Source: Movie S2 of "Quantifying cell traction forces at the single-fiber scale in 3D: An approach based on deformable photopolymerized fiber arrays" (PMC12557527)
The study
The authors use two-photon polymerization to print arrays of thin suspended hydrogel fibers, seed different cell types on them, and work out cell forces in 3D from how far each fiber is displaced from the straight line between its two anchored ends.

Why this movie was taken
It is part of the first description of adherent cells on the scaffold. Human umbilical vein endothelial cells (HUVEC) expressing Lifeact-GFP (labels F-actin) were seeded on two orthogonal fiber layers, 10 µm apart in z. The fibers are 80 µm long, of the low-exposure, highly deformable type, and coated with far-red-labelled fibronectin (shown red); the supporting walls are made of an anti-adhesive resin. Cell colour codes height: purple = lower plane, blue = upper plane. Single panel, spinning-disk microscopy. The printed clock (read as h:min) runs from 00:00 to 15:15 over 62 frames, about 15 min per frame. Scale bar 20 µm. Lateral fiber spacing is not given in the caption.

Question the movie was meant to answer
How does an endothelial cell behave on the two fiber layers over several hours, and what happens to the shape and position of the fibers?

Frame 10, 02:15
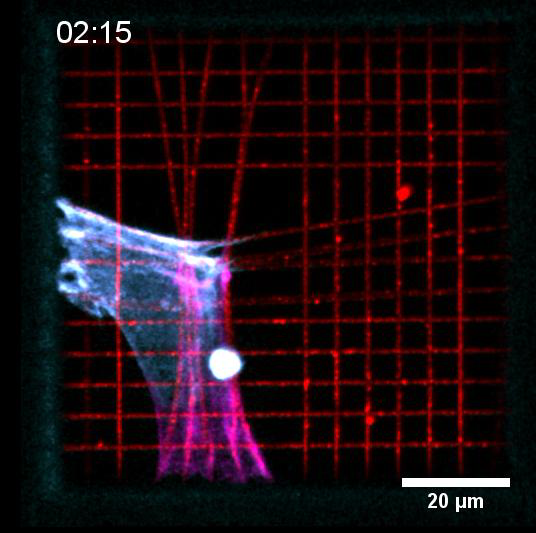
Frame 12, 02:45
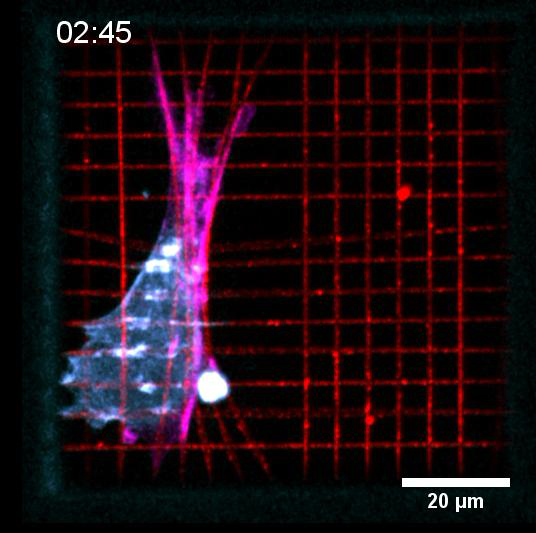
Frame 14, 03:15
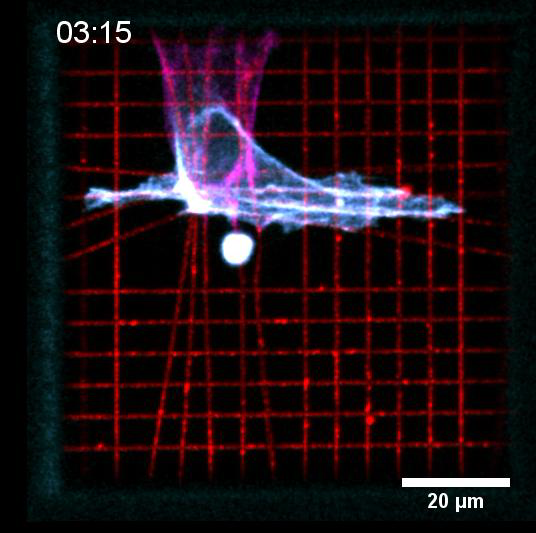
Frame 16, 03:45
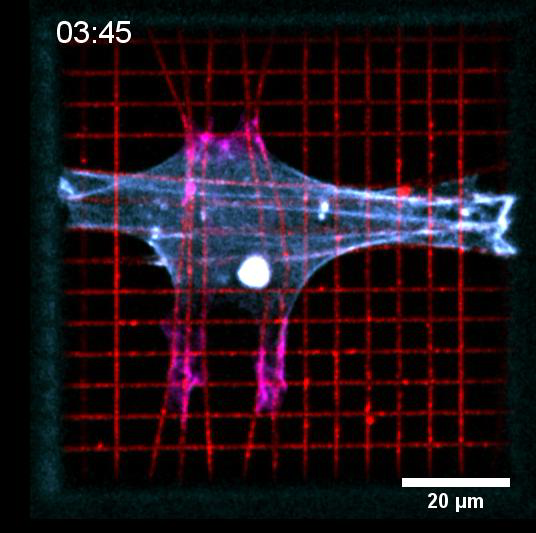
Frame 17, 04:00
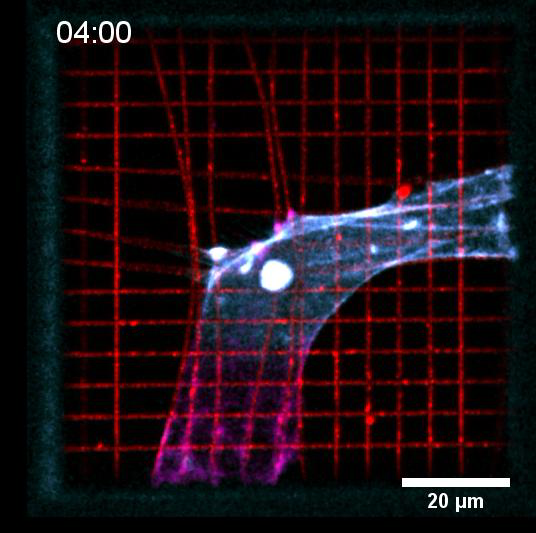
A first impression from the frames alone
The two layers flip polarity in strict alternation, so the cell cycles through the four corners of the scaffold in one rotational sense. Seen: the dominant upper-arm side and lower-layer end change one at a time, alternating between layers. From 02:15 (upper arm on one side, lower hold at one end) the lower end flips (02:45-03:00), the upper side (03:15), the lower end (by 04:00), the upper side (04:30), the lower end (05:15), the upper side (05:45) and the lower end (06:15). Each step takes about 30-45 min, and the same corner recurs after about 2 h 15 min (02:15 and 04:30; 04:00 and 06:15). The four-way spread at 03:45 is an intermediate state. The next expected sideways step does occur (06:45-07:45), but on the lower fibers along the end wall, and the upper arm is lost. The earlier notes describe separate reversals, not an ordered circuit. Inference: one layer's release may trigger the other layer's flip through limited actin, membrane or tension, giving two coupled oscillators about a quarter cycle apart. Cell chirality could also give a rotational sense, but strict alternation alone would do so. One cell and about seven flips could still be chance.

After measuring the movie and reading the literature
Cell circles four corners; coupling between layers unproven
For about four hours one blood-vessel cell on two crossed layers of soft fibers shifted its weight through the four corners of the grid in one order, but none of three other cells did this and one axis kept reversing after the other was abandoned, so two ordinary back-and-forth motions side by side could explain it.

The ordered circuit is in the movie, in one cell and over seven steps. Scored by where the actin lies, without colour, the cell goes from left/bottom (frames 9-12) to left/top (13), right/top (14-15), right/bottom (16-18), left/bottom (19-20), left/top (21-23), right/top (24-25) and right/bottom (26-32). Colour-split centroids give the same first turn; in the second turn some settings produce ties or an extra flip.

Whether one layer triggers the other is untested: no arm was cut and no matched cell is available. What the movie can test goes against a required trigger. After frame 32 the horizontal arm is gone, yet the vertical end reverses at frames 33, 42, 50 and 57, the kind of unaccompanied flip the first reader named as refuting, though outside the chosen window. Within the window the delay between axes shrinks from 45 to 15 minutes.

Three other cells were examined and none shows the circuit. In S9 the vertical end goes bottom, top, bottom, twice without any sideways arm. S12 rounds up, then holds one corner. The S1 fibroblast mostly keeps one vertical end. S9 and S12 were judged by eye and differ in spacing or stiffness. S10 is the same cell.

My explanation, an inference at about 60%, is two back-and-forth motions with similar rhythms. Independent oscillators alternate for eight flips in 36-49% of simulations at 10-20% scatter. This is not decisive: at 30% scatter, nearer the whole-movie value, it falls to 22-27%, and a purely memoryless process is unlikely (1-2%). Alternation by itself fixes the rotational sense, so handedness adds nothing.

End-reversal is known on microlanes, though not on 70 um ones in that study, and seesaw competition between arms is known in HUVECs on planar networks. The source paper's passages, Figs 1 and 4 and SI passages do not report the circuit. S10 draws the vertical fibers on top, so the S2 height labels may be inverted.

One feature remains: vertical half-periods lengthen from 60-75 to 105-135 min (fixed-midline flips at 9, 13, 17, 21, 26, 33, 42, 50, 57). The slowing starts while the horizontal arm is still attached, so its loss is not the obvious cause. This is a neat single-cell case of known behaviour, not evidence for two coupled oscillators.

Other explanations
1. Coupling: release in one layer triggers the other's flip. About 25%. For: strict order over 7 steps in 1 cell; faster vertical reversals while both axes are held. Against: vertical reversals persist alone; lag drifts; 0 of 3 other cells show the circuit. Required arm cutting not done. Weak coupling is not excluded.

2. Random flip order. About 10%. With 4 lower and 3 upper flips, 1 of 35 orders alternates lower-first (3%, my arithmetic); memoryless intervals alternate in 1-2% of runs. Against it, but the window was chosen after seeing the data, which makes both figures too small.

3. Chirality sets the clockwise sense. About 4%. For: reported clockwise endothelial bias (abstracts only). Against: alternation alone fixes the sense; the signed area is +1212 um2 in the window and -467 um2 after frame 33. One cell and an uncertain viewing side cannot test handedness.

4. Display, focus or segmentation artefact. About 1%. Scoring without colour gives the same order, and S10 shows the same shapes.

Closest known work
- PMC7153896 (opened by keyword), nearest for the reversals. Quasi-periodic pole-to-pole migration of MDA-MB-231 cells on short microlanes; reversal at the ends; reversal time about 100 min. Same: run to the end, depolarise, reverse. Differs: one axis, printed 2D lanes, another cell type, and no periodic motion on 70 um lanes.
- PMC12757058 (opened by keyword), nearest for the arms. HUVECs and macrophages on hexagonal networks; competing arms show seesaw oscillations, with stick-slip length-speed cycles. Same: HUVEC, arms competing in one cell. Differs: planar network, no ordered two-axis circuit in the passages read. It cites Ron et al., Nat Phys 2024 (Y junctions), not opened.
- PMC6527183, PMC9729015 (abstracts only). Endothelial clockwise chirality; no arm cycling.
- PMC5809563 (not opened; search opening only). Glioblastoma cells on suspended nanofiber networks.

Left as new: the corner order on two orthogonal suspended layers, in 1 cell.

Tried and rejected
- Layer-relative phase angle as a steady rotor: it jumps and dwells (near 50 and -170 degrees) instead of advancing evenly.
- Lag correlation: peak r = 0.76 with vertical following horizontal by 0.25 h, not a stable quarter cycle; the two measures share a reference and are partly linked.
- S1 colour-split flips lie near zero and are mostly noise; by eye the vertical end mostly stays at the top.
- S3 is too crowded to score.
- Ten searches found no ordered two-layer circuit in the titles and openings shown; the search covers openly licensed papers only and matches titles and abstracts.
- Not run: arm cutting, drug perturbation, matched 5 um HUVECs, numerical corner scoring of S9 and S12.

